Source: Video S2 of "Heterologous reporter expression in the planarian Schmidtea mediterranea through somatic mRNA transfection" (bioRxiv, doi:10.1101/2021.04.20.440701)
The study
The authors deliver synthetic mRNA encoding nanoluciferase (Nluc), an enzyme that emits light when given its substrate, to cells and animals of the asexual planarian Schmidtea mediterranea. They use luminescence because planarian tissue is strongly autofluorescent.

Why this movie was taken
It follows individually segmented cells taken from Video S1, a time-lapse of cells dissociated from whole planarians and given RPL15-sNluc2 mRNA (planarian codon-optimised Nluc with RPL15 UTRs) with the reagent Viromer. Transfection complexes and substrate (fluorofurimazine) were added together at time 0 and imaging began immediately, at room temperature, 20× air objective, 1 frame per min, 30 s exposure. Four stacked plots, apparently one cell each, show luminescence (AU; vertical scales differ) against time (0-600; the axis label is partly hidden, but the unit should be min). The small false-colour inset in each plot appears to be the cropped image of that cell; its contrast may be rescaled between frames. No scale bar.

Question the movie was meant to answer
How does the luminescence of individual cells change over time after the mRNA complexes are added?

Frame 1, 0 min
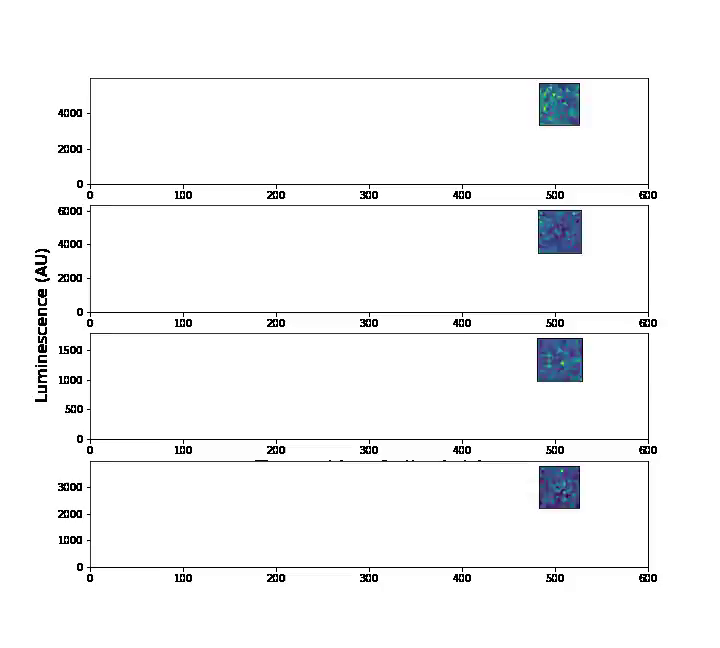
Each plot follows what appears to be one cell dissociated from a planarian. It is probably a differentiated cell rather than a neoblast (the dividing stem cell), because in related work NanoLuc-positive planarian cells all lacked the neoblast marker smedwi-1 (PMC9971864); nothing here identifies its type. The cell has just met Viromer complexes carrying Nluc mRNA. From work on polymer carriers in other cells, it probably takes these up by endocytosis, and some mRNA must then escape the endosome into the cytosol. Ribosomes can translate it there without nuclear entry, with the RPL15 UTRs and planarian codons presumably helping. The enzyme oxidises fluorofurimazine using oxygen, without ATP, and emits light. Luminescence therefore reports active Nluc with access to substrate and oxygen: it rises as synthesis outpaces enzyme loss, and can fall if mRNA decays, enzyme is lost, substrate runs out or the cell dies. The experiment asks when each cell starts making enzyme, how fast, and whether cells behave alike.

At time 0 no reporter output is detectable. No trace is drawn yet, and the insets hold only scattered speckle with no cell-shaped glow, as expected before delivery and translation. That speckle is most likely camera noise stretched by display scaling, so it says nothing about expression, and the dark crops cannot show whether the cells are healthy.

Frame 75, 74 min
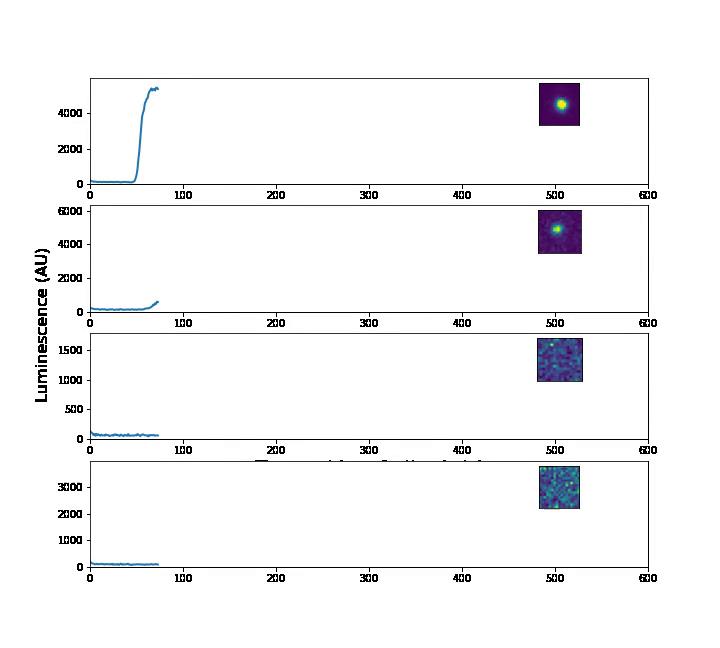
The cells begin making active Nluc one at a time, although all met the complexes together. The first stays at baseline until about 48 min, then climbs to roughly 4,000 AU within about 10 min, and levels off near 5,400 by about 65-70 min. The second starts at about 60 min and is still accelerating at roughly 600 AU, while the other two remain at background with no cell-shaped glow.

Nluc is small, and ribosomes should need only a minute or so per copy, so the lag probably reflects uptake and endosomal escape. The abrupt take-off would fit one endosome releasing many mRNAs at once, though sudden substrate access to enzyme already made is possible.

Nluc is long-lived in mammalian cells, so the quick plateau may mean that translation stopped or substrate became limiting, rather than synthesis balancing turnover; detector saturation is not excluded. The slight early dip shared by all traces is probably background settling.

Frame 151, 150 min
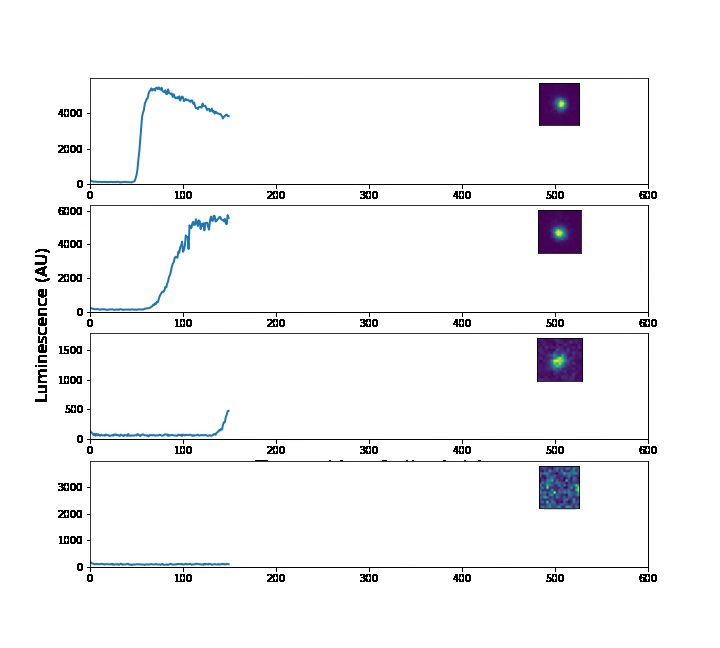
The cells are now in different phases of the same process. The first loses Nluc activity after a brief peak, falling fairly steadily from about 5,400 AU near 75 min to 3,850. The second climbs for some 40 min, more slowly than the first, then levels off at about 5,000-5,700. The third switches on only at about 135 min and reaches roughly 480, while the fourth stays at background.

The second cell holds its light while the first fades, so the two differ in their balance of synthesis and loss. In the first, synthesis has probably dropped below loss, through mRNA decay, translational shutdown, Nluc inactivation during catalysis or leakage from a failing cell. Falling substrate is not excluded, because continuing synthesis in the second cell could mask it. The earlier "plateau" was a short peak, and this fall argues against lasting detector saturation.

The staggered starts support delivery as the variable step, with slower release or less efficient translation possibly stretching the second cell's rise. Its minute-scale jumps probably reflect movement or segmentation, being too abrupt for enzyme turnover.

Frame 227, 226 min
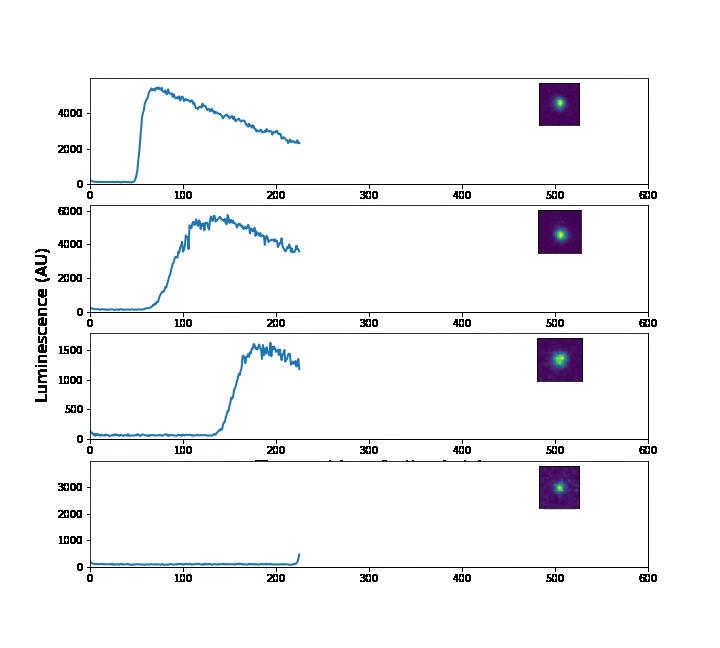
Each cell goes through its own pulse of reporter output, timed from its own switch-on. The third rises for about 40 min to roughly 1,550 AU, holds briefly, then slips to 1,200. The second leaves its peak near 150 min and falls to about 3,550, while the first continues down to 2,300. The fourth switches on only at about 222 min, reaching 480 within minutes as a compact glow appears. Its mRNA was therefore probably protected in complexes or endosomes for over 3.5 h, and usable substrate remains.

Because rises end at different clock times, net synthesis probably stops cell by cell, through mRNA decay or translational shutdown. The third cell's lower peak could mean fewer released mRNAs.

After subtracting each cell's pre-expression baseline, the three declines run at a similar 0.55-0.7% per minute, which suggests a common loss process. The first cell's loss has sped up, from about 0.5% per minute before 150 min to 0.7% now. A fixed first-order enzyme decay would keep that fraction constant, so fading residual synthesis or falling access to substrate probably adds to it.

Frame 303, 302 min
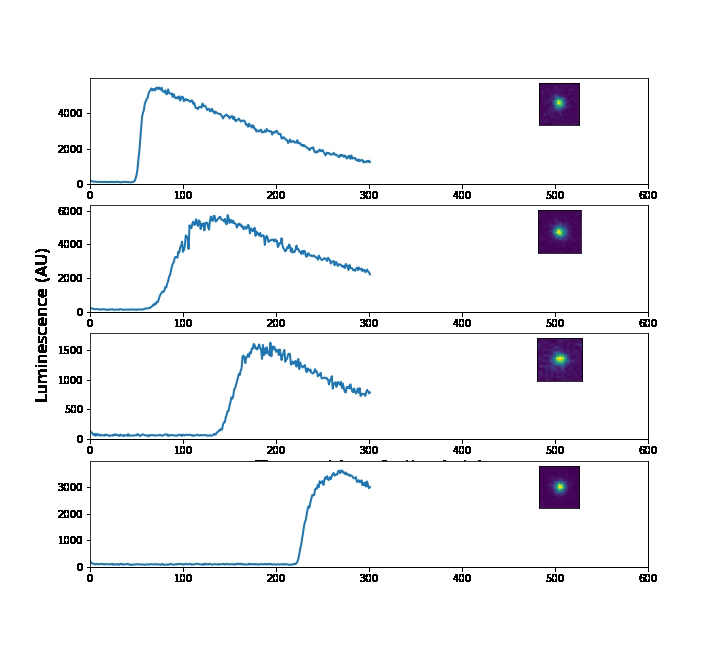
The fourth cell completes its switch to net loss, so all four now share the same sequence of delay, burst and decline, and only the clock time differs. It reaches about 2,700 AU within 17 min of switching on, slows, peaks near 3,600 at about 270 min, then slips to just over 3,000. This late cell outshines the third more than twofold, so late delivery need not mean low output, and substrate was still abundant enough to support strong light. The decelerating rise suggests the delivered mRNA was losing translational activity within tens of minutes.

The older cells keep fading, to about 1,250, 2,250 and 760 AU, losing roughly 0.7-0.9% per minute above baseline. The first cell, furthest from its burst, loses the largest fraction and has sped up again, although its curve flattens because less light is left to lose. Residual synthesis that gradually ends would produce this, with Nluc inactivation or turnover underneath; gradual loss of substrate access still fits. Light stays compact and falls without abrupt collapse, giving no sign of sudden lysis.

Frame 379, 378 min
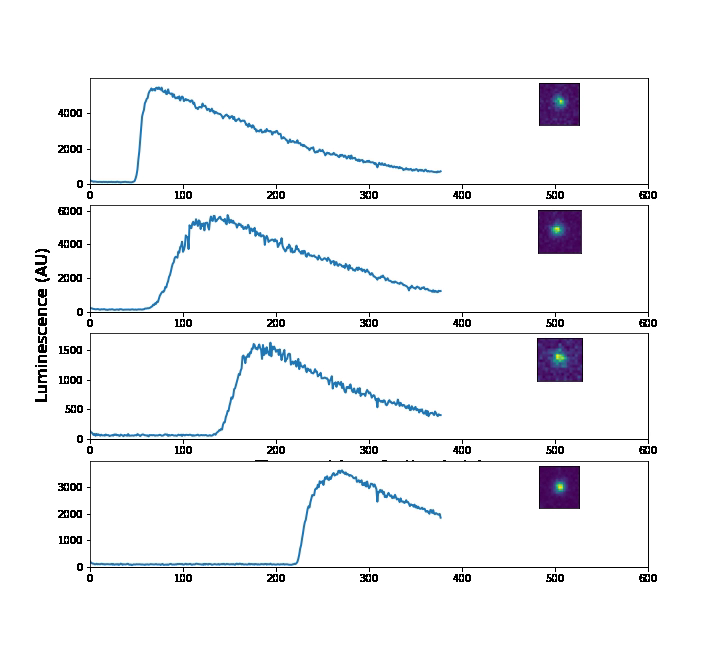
All four cells are now in net loss of Nluc activity, and none starts a second burst, so any further mRNA release or translation is too weak to outpace the losses. From 302 to 378 min they fall to about 690, 1,250, 410 and 1,900 AU. Above baseline, the three older cells lose about 0.9% per minute and the fourth, youngest since its burst, about 0.65%: apparent half-lives of 75-105 min. The brief dip near 308 min appears in all four cells, so it is probably an acquisition fault.

That is far faster than purified NanoLuc decays (half-life about 11.5 days at 37 °C, PMC6613265), so ordinary enzyme instability seems an incomplete explanation. Elsewhere in the same field (Video S1), one cell bursts at about 330 min: a diffuse cloud spreads from it, emitting roughly ten times the cell's light, and its glow then drops within minutes. That cell probably spilled active Nluc into medium still rich in substrate, so intracellular light can under-report enzyme, perhaps because substrate enters slowly or the cytosol inhibits the enzyme. These four cells show no such flash or collapse.

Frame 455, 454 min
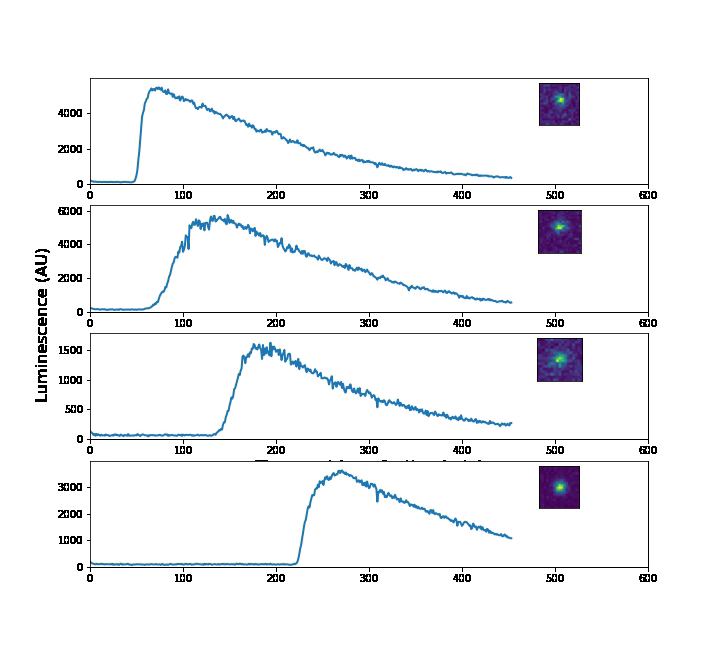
All four cells keep losing Nluc activity without a second burst, so any remaining translation stays too weak to restore the signal. The light falls to about 400, 600, 245 and 1,090 AU, still above each cell's pre-expression baseline of roughly 70-190 AU.

Above those baselines, the first cell loses about 1.0% per minute, the second 1.2%, the third 0.9% and the fourth 0.8%, or half-lives of about 57-86 min. The second and fourth have sped up since the previous interval and the first and third have barely changed, so no cell is slowing to a stable plateau. This fits residual synthesis ending in all of them while active enzyme, or its access to substrate, continues to run down.

The remaining spread is modest, and readings this dim make the differences tentative, so it does not show that any one cell inactivates its enzyme faster. The light is lost gradually from compact glows, which again gives no sign of sudden lysis, though slow leakage remains possible.

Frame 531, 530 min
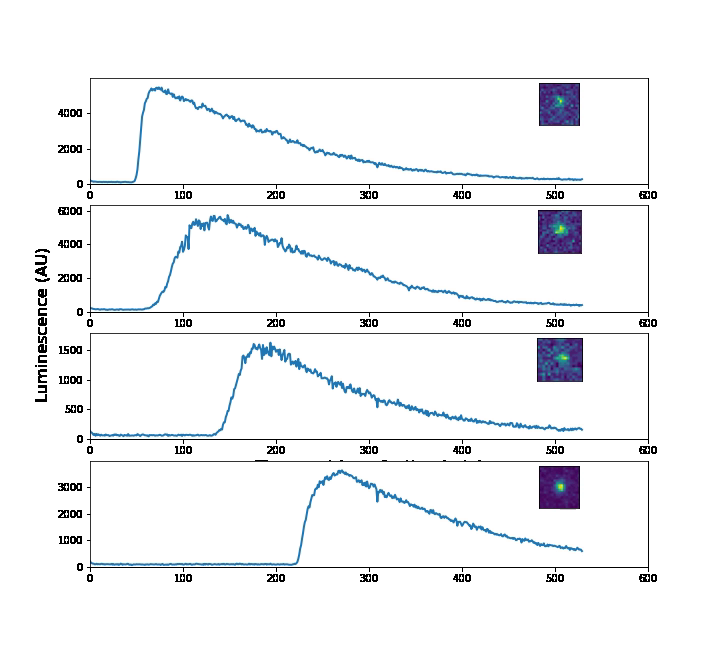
All four cells keep running down their active Nluc, and none makes a second burst. Any mRNA still trapped in endosomes is therefore released or translated too little to replace the loss. Light falls to about 290, 430, 170 and 640 AU, so the first three approach their pre-expression baselines while the fourth, which started latest, stays well above its own.

Above baseline all four lose a similar 0.7-0.8% per minute. The fourth gives the clearest record, with an average half-life of about 95 min since its peak, which suits a roughly proportional loss. The first two have slowed from 1.0-1.2%, perhaps through a little residual synthesis or stable enzyme, but they are now so dim that the change is tentative.

Another cell in the same field (Video S1) flashes at about 470 min into a diffuse cloud more than ten times brighter than the cell had been. This late, the medium probably still holds plentiful substrate and that cell still held much active enzyme, so exhaustion of the whole well is unlikely to explain the fading by itself. The four cells plotted here show no flash and no sudden drop.

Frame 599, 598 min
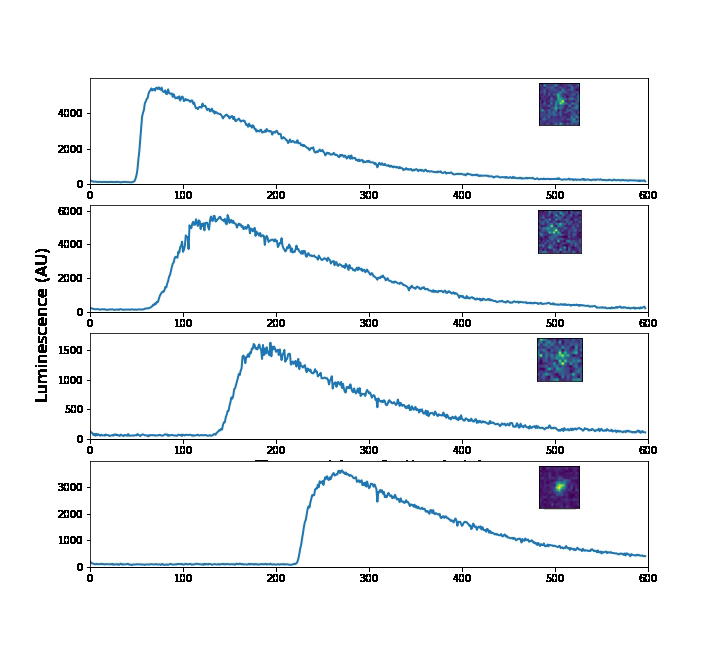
The cells end the recording near the bottom of their declines, with no second burst. Light reaches about 200, 270, 110 and 430 AU; the first three glows now barely stand above noise, while the fourth, which started latest, stays compact and clear.

The fourth cell still halves its baseline-corrected output about every 95 min, as it has on average since its peak, so a roughly proportional loss holds over 5 h. The first and third keep approaching baseline, which argues against a large reserve of stable, visible enzyme in them.

The second cell drops somewhat faster at about 533-555 min as its glow moves off-centre, unlike its neighbours', and then holds near 270-290 AU. It probably shifted within the measured area, so neither the drop nor the later levelling need reflect the enzyme; partial leakage is possible.

Overall, each cell makes one burst, starting anywhere from about 48 to 222 min. Timing probably reflects delivery, while enzyme inactivation, loss of substrate access and leakage remain unseparated.

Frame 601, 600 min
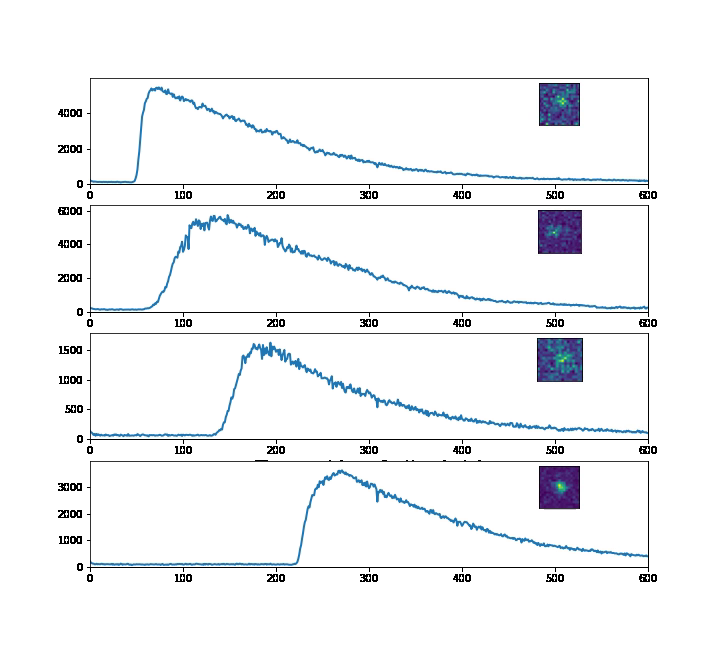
The four cells show no resolvable change in active Nluc over these last two minutes, as expected: with the fourth cell's half-life of about 95 min, it should lose only about 1-2% of its light, which is less than the minute-to-minute noise. It ends near 410 AU with a compact glow, so it still holds working enzyme with usable substrate and oxygen more than six hours after switching on. The first three cells stay close to baseline, each with a faint glow. Their slightly different look from the last frame is within photon noise and display rescaling, so it marks neither recovery nor loss.

The recording therefore ends before the fourth cell's reporter has run out, and does not show how long its Nluc activity lasts. It also cannot show whether the dimmer cells are dying or are healthy cells whose enzyme or substrate is nearly exhausted.

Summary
Each planarian cell probably takes up Nluc mRNA complexes by endocytosis. mRNA that reaches the cytosol is translated, and the enzyme emits light by oxidising fluorofurimazine. Luminescence therefore reports active Nluc with substrate and oxygen, not mRNA or total enzyme directly.

All four cells met the complexes at 0 min but switched on separately, at about 48, 60, 135 and 222 min. Each rose to near its maximum in about 20-50 min, reaching roughly 5,400, 5,600, 1,550 and 3,600 AU, then held briefly and declined. By about 300 min all were in net loss. By 600 min the first three were near baseline, while the fourth still gave just over 400 AU from a compact glow.

After baseline subtraction, the declines average half-lives of about 80-95 min, although the first two cells faded more slowly at first. Synthesis probably falls off soon after delivery, leaving enzyme loss or inactivation, reduced substrate access or both to shape the tail. No cell here lost its light abruptly. In Video S1, the source field, two other cells instead threw off a brief luminous cloud, at about 330 and 470 min, as lysis would predict.

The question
After a delay that differs between cells, luminescence rises in one burst, peaks and decays gradually over hours. The movie answers this clearly for these four cells. The 0 min frame shows no expression; 150 min shows one cell fading, one at its peak, one starting and one silent; 378 min shows all four declining; and 530 and 600 min show the late tails.

Four selected, expressing cells cannot give the population's timings. Video S1 shows about 110 luminous spots starting throughout the first hours, with a mean onset near 140 min, matching the authors' figure; the transfected fraction stays unknown because silent cells are unseen. The light cannot separate mRNA loss, enzyme inactivation, substrate access and leakage, and viability is unknown. Cell type is not shown, though NanoLuc-positive planarian cells in related work were not neoblasts (PMC9971864).

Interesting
1. Onset is staggered and abrupt, and late onset need not mean low output: the fourth cell outshines the third. A rare endosomal release of variable mRNA dose could explain this; in HeLa cells only a small fraction of RNA leaves a damaged endosome (PMC12217163). Moderately sure of the pattern, less of the cause. Test: image labelled mRNA with an endosome-damage reporter such as galectin, alongside luminescence and cell-type markers.

2. None of these four cells bursts twice, although mRNA in the fourth stays usable past 220 min. This is not a rule: in Video S1 a few spots brighten again, for example at about 150 and 430 min, though movement or a neighbour is hard to exclude there. Second releases are probably uncommon rather than blocked. Test: give a second mRNA encoding a spectrally distinct luciferase, hours later.

3. Light halves in about 80-95 min, far faster than purified NanoLuc decays (half-life about 11.5 days at 37 °C, PMC6613265). The clouds in Video S1 emitted more than ten times the intact cell's light, so those cells probably still held much active enzyme and the medium still held substrate. Fading may thus reflect poor substrate entry, local consumption or inhibition inside the cell as much as enzyme loss. The authors report that added substrate revived some dim cells, so substrate matters but may not be the whole cause. Confident of the decline, unsure of the cause, and two bursting cells are few. Test: lyse single cells at set times in fresh substrate, and measure Nluc protein after blocking translation, with viability dye.

